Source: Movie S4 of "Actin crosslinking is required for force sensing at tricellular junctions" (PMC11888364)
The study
The authors ask how actin networks at cell junctions respond to mechanical force in the epithelium of living Drosophila embryos, and what the actin-crosslinking protein Fimbrin does there.

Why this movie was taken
To compare cell rearrangement during body axis elongation with and without Fimbrin. Top: wild-type embryo. Bottom: Fimbrin null mutant embryo. Both express Spider-GFP, a cell membrane marker (grey). Coloured overlays mark cells in T1 processes, rearrangements in which cells meet at a shared 4-cell vertex; the colour gives how long that vertex lasted (scale 0.25 to 7.0 min, dark purple short, pale yellow long). Anterior is left, ventral down. Each panel is about 110 x 65 µm. There are 100 frames; the printed clock runs from 0.00 to 24.75 min, about 15 s per frame.

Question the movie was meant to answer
Does loss of Fimbrin affect cell rearrangement during axis elongation, including how long 4-cell vertices last?

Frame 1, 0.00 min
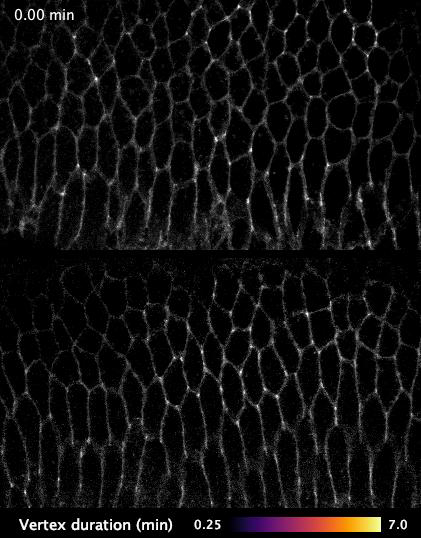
The germband of the Drosophila embryo is a single-layered epithelium that is about to lengthen the body axis by having its cells trade neighbours. In wild type, as known from other work, myosin II is enriched at the vertical edges between anterior and posterior neighbours. Its pull shrinks those edges until four cells meet at one vertex, and a new edge then grows along the head-to-tail axis, completing a T1 process. Adherens junctions carry this tension through their attached actin. Fimbrin crosslinks actin filaments, so its loss could alter how junctions transmit or withstand force, and thus how quickly four-cell vertices form or resolve.

At time zero both epithelia are intact sheets that have yet to show a marked T1: Spider-GFP outlines closed cells meeting mostly at three-cell vertices, and no cell carries a duration overlay. Ventral cells in both embryos are drawn out along the dorsal-ventral axis, while more dorsal cells are rounder. Mesoderm invagination at the ventral midline probably stretched them, leaving long vertical edges available to contract. The Fimbrin mutant has therefore built a continuous epithelium with similar starting geometry, so any defect would have to emerge as the cells rearrange. Its fainter outlines in places may reflect imaging depth rather than less membrane.

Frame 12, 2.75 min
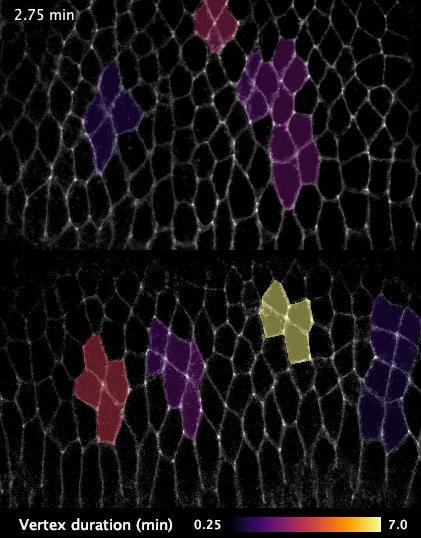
Both epithelia have begun trading neighbours, so losing Fimbrin does not prevent cells from forming four-cell vertices. Each embryo has one marked T1 by 1.00 min and several by 2.75 min. Some groups share cells: in the mutant's posterior, successive vertices line up along the dorsal-ventral axis, as expected if myosin contracts linked vertical edges together, though myosin is not imaged here.

The overlay gives each vertex's total lifetime, not its age, because one mutant quartet is already coloured near 7 min when first marked at 1.25 min. Its four cells still meet at a point at 2.75 min, so this junction may be slow to grow a new edge. The other vertices, up to roughly 3.5 min, overlap between genotypes. One exceptional vertex hints at delayed resolution without Fimbrin but cannot establish it.

Both sheets move ventrally by 13–16 µm and are first stretched along the dorsal-ventral axis, until about 2 min. This fits the pull of mesoderm invagination known from other work (PMC11081494) and suggests similar stages, although whole-embryo movement could contribute. The wild-type sheet lengthens by about 8% along the head-to-tail axis over this interval, against about 3% in the mutant.

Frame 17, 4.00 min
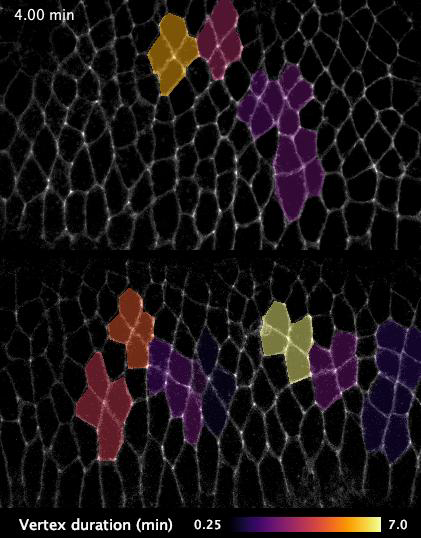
Neighbour exchange is spreading through both epithelia, and wild-type cells can also hold a four-cell vertex for a long time. A dorsal wild-type quartet first marked at 3.25 min carries a lifetime of roughly 6 min. Slow resolution is therefore not unique to the mutant, which weakens my earlier hint from its single near-7-min vertex. The mutant adds vertices spanning a wide range, from well under 1 min to about 2 and 5 min, so losing Fimbrin still permits fast T1s. Resolution may depend on local tension and on how readily each vertex grows a new edge, but neither force nor actin is visible here.

The mutant's shortest-lived quartet stays marked from 3.00 through 4.00 min, longer than its assigned lifetime, so marking must cover more of the T1 than the vertex itself. The near-7-min quartet still meets at a point. The anterior wild-type quartet loses its mark by 3.75 min, probably having finished its exchange. Both sheets keep shifting ventrally by similar distances.

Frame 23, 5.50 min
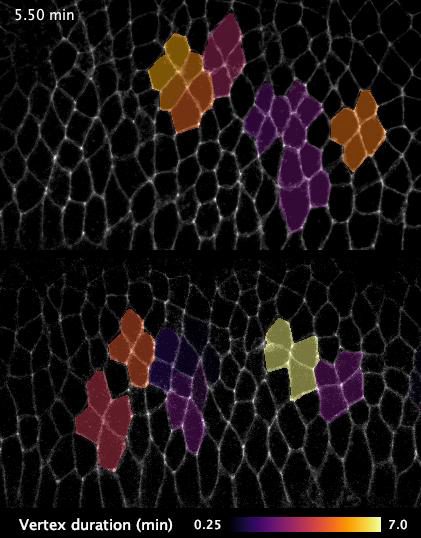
Both epithelia keep making four-cell vertices, but their balance over this interval runs opposite to a simple "slow without Fimbrin" picture. In the wild type, two long-lived vertices, each of roughly 5 min total lifetime, join the marked set. One appears at 4.75 min and shares two cells with the existing 6-min quartet, so neighbouring vertices are being held at once, perhaps because linked edges are contracting together. The other appears more posteriorly at 5.50 min.

In the mutant, turnover is quick: the two posterior short-lived quartets lose their marks by 4.50 min and the shortest-lived central one by 5.25 min, probably having exchanged neighbours. Other brief T1s start nearby, at 4.50 and 5.25 min, reusing some of the same cells. Yet the mutant's near-7-min quartet still meets at a point about 4 min after it was first marked. Fast and stalled vertices thus coexist in one tissue, suggesting that resolution depends on local conditions as well as genotype. These few events cannot show whether Fimbrin shifts the average.

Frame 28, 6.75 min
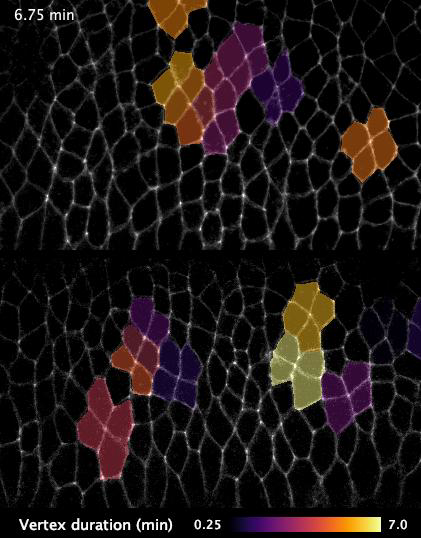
Both epithelia combine quick exchanges with vertices that stay stalled, and the wild-type sheet lengthens about twice as fast as the mutant. Its three central short-lived quartets lose their marks together at 6.00 min, probably having exchanged neighbours, while the long-lived quartets on either side stay marked. The distance between those quartets along the head-to-tail axis grows by roughly 6%. The mutant's anterior and posterior quartets separate by only about 2%. The whole sheets show the same difference, at nearly 4% and 2%.

In wild type, new T1s join the dorsal cluster from 5.75 to 6.75 min, sharing cells with their neighbours; linked edges may be contracting together there. A ~5-min vertex also forms at the dorsal edge at 6.25 min. In the mutant, a short-lived quartet appears at 5.75 min, overlapping a longer-lived one, so a cell can be held at one vertex while exchanging quickly at another. Two central brief T1s end at 6.00 and 6.50 min. The near-7-min quartet still meets at a point, and a vertex of roughly 6 min forms just dorsal to it. Two prolonged vertices side by side suggest a local delay, but wild type has such a pair too.

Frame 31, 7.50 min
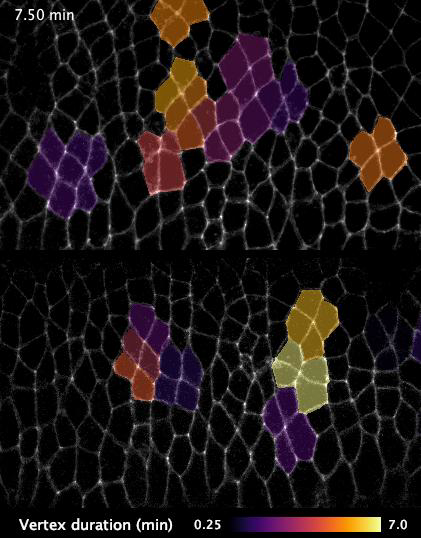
Both epithelia keep recruiting new cells into T1s, and the wild type is now exchanging neighbours across a broader stretch of the germband. In its anterior region, a four-cell vertex of roughly 1.5 min lifetime appears at 7.25 min, followed by another just posterior to it at 7.50 min. One cell lies between the two vertices. It is probably losing both its anterior and posterior neighbours, so dorsal and ventral cells can wedge in on either side, adding to axis length. A third wild-type quartet, of about 4 min, forms at 7.00 min beside the long-lived dorsal cluster, while a T1 of roughly 2 min newly bridges that cluster to its posterior neighbours.

In the mutant, two quartets lose their marks, at 7.00 and 7.25 min, probably having exchanged neighbours. A short-lived T1 then forms directly ventral to the near-7-min quartet, which still meets at a point. Stalling therefore stays local without blocking rapid exchange next door, even without Fimbrin.

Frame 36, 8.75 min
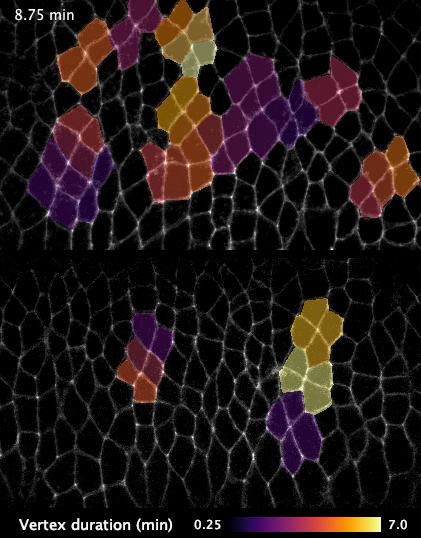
The two epithelia now diverge in how often cells enter T1s: the wild type recruits about eight new quartets, whereas the mutant shows none. The wild-type events spread along the germband. A central vertex fills in at 7.75 min, others form on both sides by 8.00 min, and the posterior ~5-min quartet gains a ventral neighbour at 8.50 min. Many share cells, so one contraction probably loads adjacent edges.

At 8.75 min, wild-type cells also form a dorsal vertex coloured at the top of the scale, so the mutant's near-7-min vertex is no longer exceptional. That mutant quartet and its ~6-min neighbour still meet at points, while its brief T1s lose their marks by 8.00 and 8.50 min.

Ventral drift, similar until about 5.50 min, is now about 4 µm in wild type against just over 1 µm in the mutant, and the wild-type sheet lengthens by nearly 4% against under 2%. Fewer new T1s and slower lengthening could mean weaker edge contraction without Fimbrin, but a brief lull or differences in stage or imaged region remain possible.

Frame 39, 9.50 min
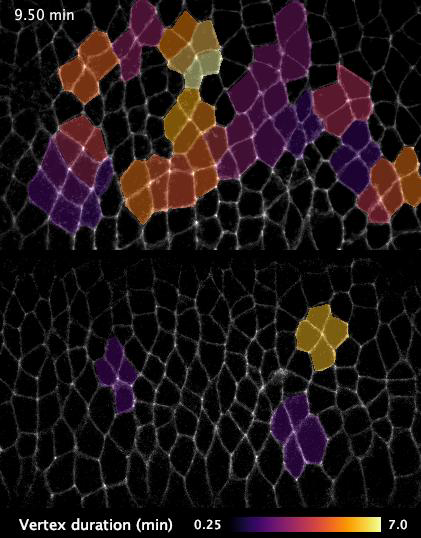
The mutant is now releasing its longest-held junction, so even a vertex lasting close to 7 min without Fimbrin can eventually let go. That quartet loses its mark at 9.50 min, about 8 min after it was first marked, having probably begun a new edge, though none is clearly resolved here. Its dorsal ~6-min neighbour still meets at a point, so release is vertex by vertex. Anteriorly, two overlapping mutant T1s lose their marks at 9.25 and 9.50 min, and a short-lived quartet forms nearby, ending the lull.

The wild type keeps adding vertices and loses none: a ~5-min one lengthens the ventral row at 9.00 min, and two briefer ones follow dorsally and posteriorly at 9.25 min. Many more wild-type cells are therefore in T1s.

Posterior cells move away from anterior ones by roughly 2–3% in both embryos, so the mutant is elongating despite fewer marked T1s, perhaps through cell shape change or pulling from neighbouring tissue. Ventral drift remains faster in wild type.

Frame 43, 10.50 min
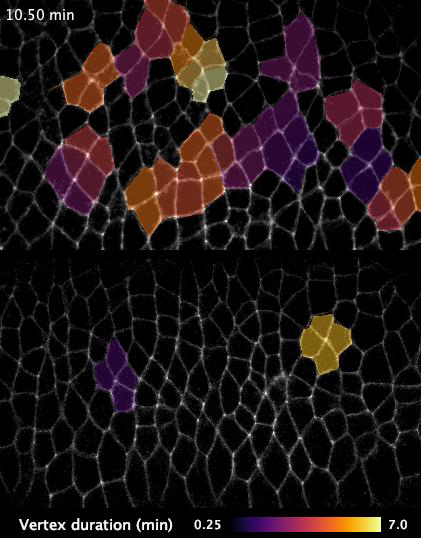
Wild-type cells now finish some long-held vertices while starting others, so a stalled junction there can also release. At 9.75 min two quartets of roughly 2 min posterior to the dorsal cluster lose their marks, probably having exchanged neighbours. At 10.50 min the dorsal ~6-min quartet, first marked at 3.25 min, follows, probably having begun a new edge. The adjoining quartet of roughly 5 min, which shares cells with it, stays marked. Linked vertices can therefore form close together yet resolve separately, pointing to control at the individual junction. A brief anterior T1 also ends at 10.50 min. A dorsal quartet of about 4 min joins at 9.75 min, a short-lived central one at 10.00 min, and one near 7 min at the anterior edge at 10.25 min.

The mutant starts no new T1s and loses its brief posterior one at 10.50 min, leaving two marked quartets; its ~6-min vertex still meets at a point. The sheets lengthen by about 2.5% in wild type and 2% in the mutant, so this mutant's recruitment deficit is matched by only a small difference in local elongation over this minute. Cell stretching or pull from neighbouring tissue may contribute.

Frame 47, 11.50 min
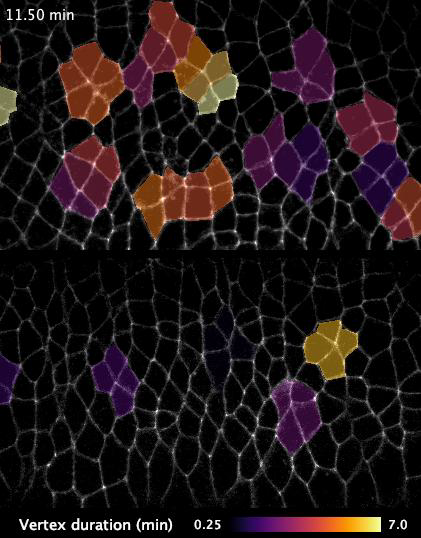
Fimbrin-null cells resume making T1s, so their scarcity over the last few minutes looks at least partly like a lull rather than a lasting inability to form four-cell vertices. A dorsal-central quartet with one of the briefest lifetimes appears at 11.00 min. Two more short-lived ones follow at 11.25 min, at the anterior edge and ventral to the ~6-min quartet. That quartet stays marked, so brief and prolonged vertices again sit close together.

Wild type still has more cells in T1s. At 10.75 min its anterior-dorsal ~4–5-min quartet gains neighbours, and by 11.00 min six cells converge around two closely spaced vertices. This resembles the rosettes known from other work, where linked contracting edges gather many cells and the centre can hold several separate vertices (PMC6894751). A long-lived central quartet loses its mark at 11.00 min while the adjoining ventral row holds.

The wild-type sheet lengthens by about 3% and the mutant sheet by about 2%, so the mutant keeps extending through and after its lull, but somewhat more slowly.

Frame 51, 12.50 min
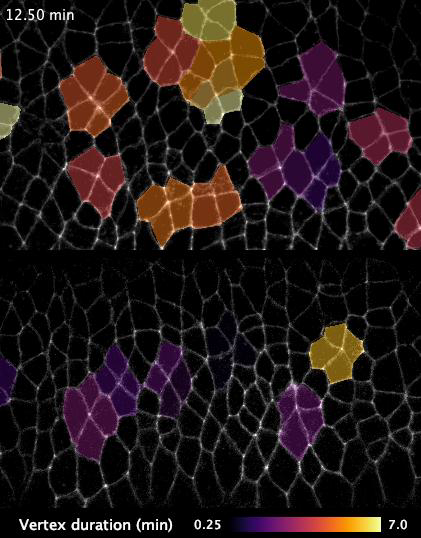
Wild-type cells now clear many of their brief four-cell vertices while prolonged ones accumulate in the dorsal cluster. The anterior-ventral T1 of roughly 2 min loses its mark by 12.00 min. The ~3-min bridge beside the dorsal cluster and a short-lived posterior quartet follow by 12.25 min, probably having exchanged neighbours. By 12.50 min the middle vertex of the ventral row is released while its flanking vertices hold, so even cells in a linked row resolve one junction at a time. Meanwhile, a vertex of roughly 5–6 min joins the dorsal cluster at 12.00 min and one near 7 min at 12.25 min, probably because contraction keeps drawing adjoining cells together.

The mutant adds two brief T1s at 11.75 min, one sharing cells with an existing quartet, and loses none. Fimbrin-null cells can therefore also link exchanges, further supporting a temporary lull. Their ~6-min vertex still holds.

Ventral drift is about 3 µm in wild type against under 1 µm in the mutant, and the wild-type sheet lengthens by about 3.5% against under 2%.

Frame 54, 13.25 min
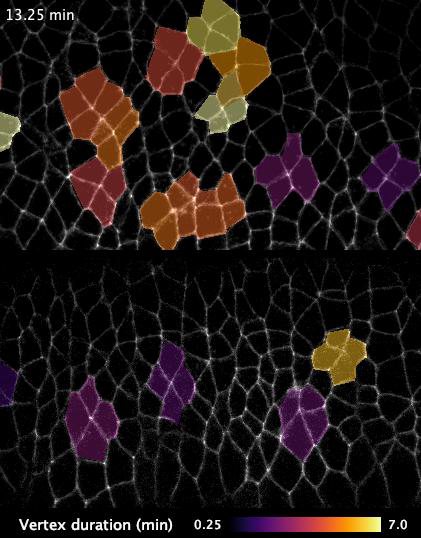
Wild-type cells keep building long-held vertices while releasing others nearby. At 12.75 min a quartet of roughly 5 min adds two cells on the ventral-posterior side of the anterior-dorsal cluster, so the linked cells now reach the anterior-ventral quartet. At 13.25 min a vertex of over 4 min fills the gap in the ventral row, so releasing one junction there did not prevent another from forming; continued contraction along linked edges probably drives both. A ~5-min quartet in the dorsal cluster loses its mark at 13.00 min, yet adjoining near-7-min vertices hold. Three shorter posterior quartets also clear, and a brief one forms there.

The mutant starts no clear new T1s. An anterior quartet of roughly 1.5 min ends at 12.75 min and the very brief dorsal-central one at 13.00 min, so recruitment without Fimbrin comes in bursts. Its ~6-min quartet remains marked.

The wild-type sheet lengthens by about 2%, against about 1% in the mutant, in keeping with slower extension of this mutant through most of the recording so far.

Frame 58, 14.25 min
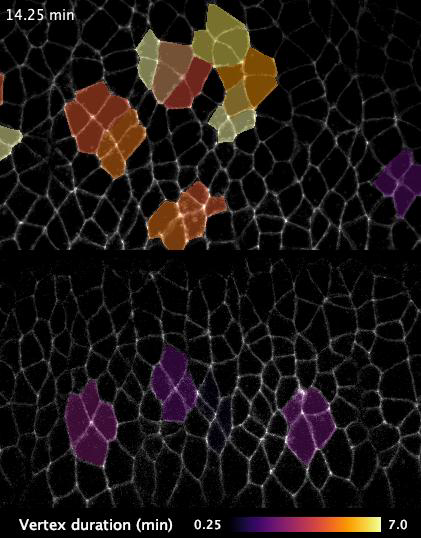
Fimbrin-null cells release their last marked long-held vertex: the ~6-min quartet keeps its mark through 14.00 min and loses it by 14.25 min, about 7.5 min after it was first marked. As with the near-7-min quartet beside it, resolution without Fimbrin was delayed there but not blocked. A brief T1 at the mutant's anterior edge also ends. A central one begins at 14.25 min with a lifetime near the bottom of the scale, so only short-lived vertices stay marked.

Wild-type cells keep their load of prolonged vertices. A near-7-min vertex forms at 13.50 min, sharing cells with the ~4-min dorsal quartet and extending that cluster anteriorly, probably through linked contraction. The ventral row's posterior vertex and a brief posterior T1 clear by 14.00 min, and the anterior-ventral quartet follows at 14.25 min, while linked neighbours hold.

The wild-type sheet lengthens by about 3%, against 1–2% in the mutant. Long stalls now predominate in wild type, the opposite of my first expectation, though this is one embryo each.

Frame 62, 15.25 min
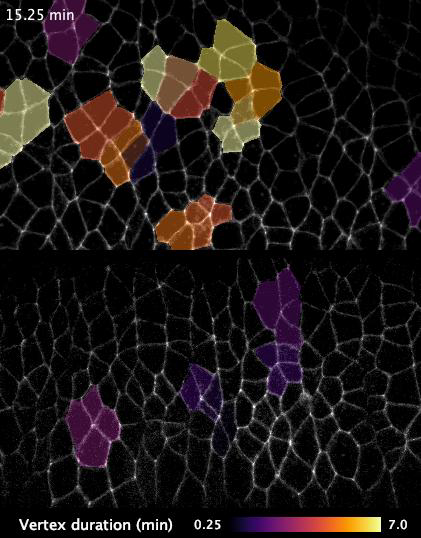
Fimbrin-null cells start a fresh burst of rapid T1s while wild-type cells keep every marked vertex and add more, so this interval again puts the long stalls in wild type.

In the mutant, a dorsal quartet of roughly 2 min lifetime appears at 14.75 min, and a ~1-min one directly ventral to it shares cells by 15.25 min. This dorsal-ventral stacking suggests contraction of linked vertical edges without Fimbrin. Centrally, a brief vertex joins its neighbours at 15.00 min as the posterior quartet loses its mark; the older central quartet follows at 15.25 min, both probably having exchanged neighbours.

In wild type, one of the briefest vertices forms at 14.50 min and shares a cell with a ~5-min quartet, so quick exchange is possible there even beside stalled junctions. At 15.00 min a near-7-min quartet forms at the anterior edge and a briefer one, of roughly 2.5 min, dorsally.

Quartets below the top of the scale have so far stayed marked about 1.5 min longer than their assigned lifetimes in both embryos, so marks probably include a little of the edge's contraction and regrowth, and mark counts overstate how long brief vertices last.

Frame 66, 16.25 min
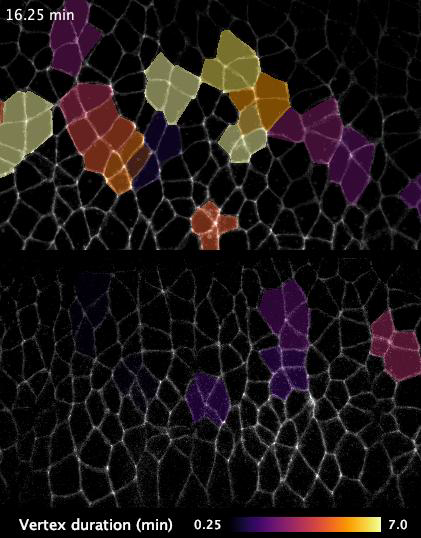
Both epithelia keep starting new T1s, but Fimbrin-null cells add mostly fleeting vertices while wild-type cells hold several prolonged ones. In the mutant, the anterior quartet loses its mark at 15.75 min, probably having exchanged neighbours. Two vertices near the bottom of the scale appear in the anterior half as it ends, together with one of roughly 3 min at the posterior edge. The briefest central T1 clears by 16.25 min while its dorsal partner and the dorsal-ventral stack stay marked.

In wild type, the ~4-min dorsal quartet and the ventral row's anterior vertex lose their marks at 15.50 min, while the near-7-min and over-4-min vertices sharing cells with them hold. This again points to resolution at the individual junction. A ~3-min vertex then extends the anterior-dorsal cluster at 15.75 min. At 16.00 min two overlapping quartets of roughly 2–2.5 min form posterior to the dorsal cluster, probably through linked contraction. Wild-type exchange has thus spread posteriorly, and its new vertices are not all slow.

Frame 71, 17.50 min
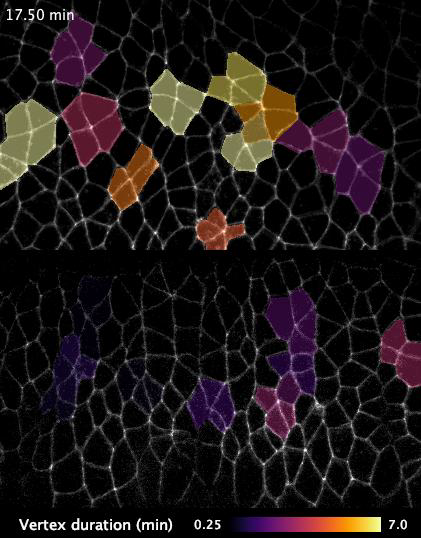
Wild-type cells pause in starting T1s and mainly release vertices, while Fimbrin-null cells add three and lose none, nearly closing the gap in marked quartets. In wild type, the middle ~4-min vertex of the anterior-dorsal cluster loses its mark at 16.75 min, probably having exchanged neighbours. The ~3-min and ~5-min vertices on either side hold, so a rosette-like group breaks up from its middle, not all at once. The adjoining brief quartet clears at 17.00 min; the near-7-min vertices stay marked.

In the mutant, a vertex of roughly 2.5–3 min forms at 16.50 min at the ventral end of the dorsal-ventral stack, sharing cells with it. Anteriorly, a ~1-min quartet appears at 17.00 min and a briefer one overlaps it by 17.50 min. Contraction can thus probably link at least three successive vertices without Fimbrin, yet all marked lifetimes there stay at or below about 3 min.

Both marked regions lengthen by about 2%, with no clear genotype difference.

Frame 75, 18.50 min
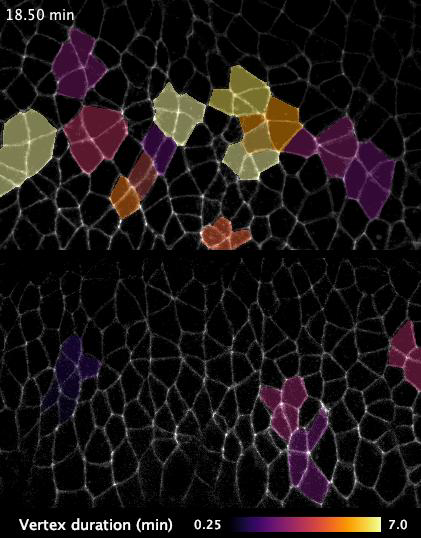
Fimbrin-null cells now finish a burst of rapid exchanges, while wild-type cells keep every marked vertex, reopening the gap in marked quartets that had nearly closed. In the mutant, two quartets with lifetimes near the bottom of the scale lose their marks by 17.75 min and the central one by 18.00 min. The two dorsal members of the dorsal-ventral stack follow together at 18.25 min, probably having exchanged neighbours. The stack's ~3-min ventral member holds, and a vertex of roughly 2 min forms just ventral to it at 18.00 min. T1 activity there thus shifts ventrally, perhaps as contraction passes along linked edges.

Wild type adds one brief vertex at 18.25 min, sharing cells with the ~5-min anterior-ventral quartet and reaching the near-7-min quartet dorsal to it. Quick exchange again begins beside stalled junctions.

The sheet lengthens by about 3% in wild type and 2% in the mutant; ventral drift remains faster in wild type, nearly 3 µm against under 1 µm.

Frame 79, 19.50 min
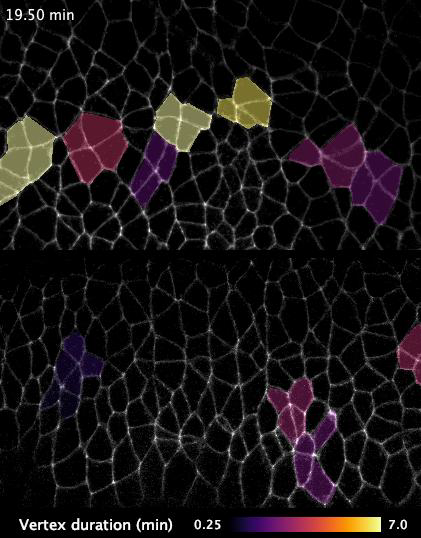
Wild-type cells release several of their prolonged vertices within half a minute, while Fimbrin-null cells hold every marked quartet and start none. At 19.00 min two adjoining wild-type vertices in the dorsal cluster, of roughly 5–6 and near 7 min, lose their marks together, probably having begun new edges. Their ~6–7-min dorsal neighbour holds. Linked vertices can therefore let go at once as well as singly, perhaps because one opening relaxes or redirects tension at the next. A brief anterior-dorsal quartet also ends at 19.00 min, and the ~5-min anterior-ventral one ends at 19.25 min while the brief vertex sharing its cells stays marked. The ventral-edge quartet disappears then too, but its cells are drifting out of view.

Wild type drops from about twelve marked quartets to seven, against five in the mutant. Both regions lengthen by only about 1–2%, so this clustered release brings no obvious surge in local extension.

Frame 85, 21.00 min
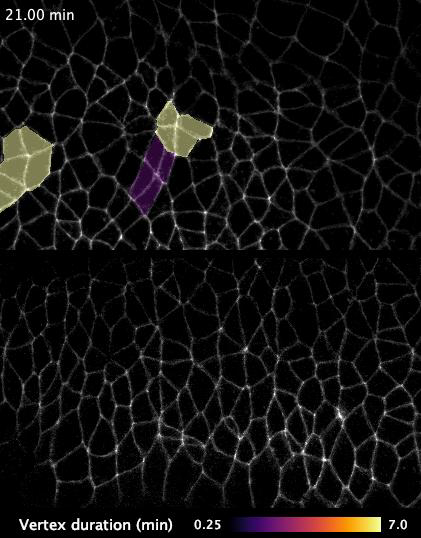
Both epithelia now mainly release four-cell vertices and start no marked T1s, leaving the Fimbrin-null sheet with none while wild-type cells still hold stalled junctions. In the mutant, the anterior brief pair and the ventral member of the dorsal-ventral stack lose their marks at 19.75 min, the posterior-edge quartet by 20.50 min, and the ~3-min stack member at 21.00 min. Their cells have probably exchanged neighbours, so linked vertices clear without Fimbrin.

Wild-type cells release a brief posterior quartet at 19.75 min, its partner and the ~6–7-min dorsal vertex at 20.25 min, then the ~3-min anterior-dorsal quartet by 20.75 min. The near-7-min vertices on either side of that quartet stay marked and barely separate, so its release has not yet lengthened the tissue between them.

The sheets as a whole keep lengthening at about their earlier pace, by nearly 4% in wild type and 3% in the mutant. Fewer marked T1s therefore need not mean that rearrangement is ending: edges may still be contracting, or growth of edges after exchange and cell stretching may carry the extension.

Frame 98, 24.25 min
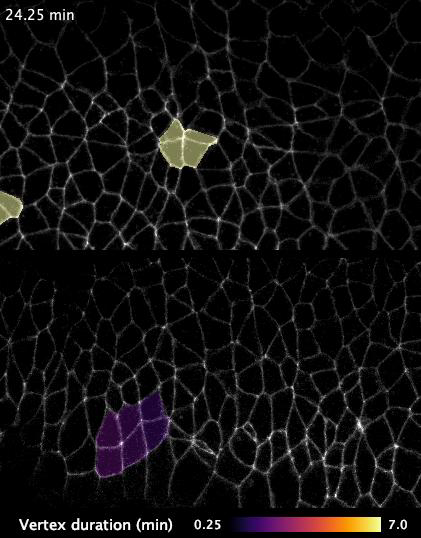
Fimbrin-null cells start exchanging neighbours again, so edges there are still shrinking late in the recording. By 22.00 min a quartet of roughly 1.5 min lifetime forms in the mutant's anterior-ventral region. By 23.00 min a slightly briefer one forms just posterior to it, sharing cells, so six cells converge around two neighbouring vertices, probably through linked contraction. Both stay marked at 24.25 min and, like most mutant vertices, are short-lived.

Wild-type cells only release vertices. The brief central quartet loses its mark at 21.75 min, and a near-7-min anterior one by 23.75 min, though its cells lie close to the edge of view. The central near-7-min quartet still meets at a point. These two long-held vertices move apart along the head-to-tail axis by roughly 6% by 23.25 min, mostly after 22.00 min. The tissue between them therefore lengthens even while both remain stalled, probably through exchanges already completed or cell stretching. Over the whole interval the sheets lengthen by about 8% in wild type and 6% in the mutant, so the two rates now come close.

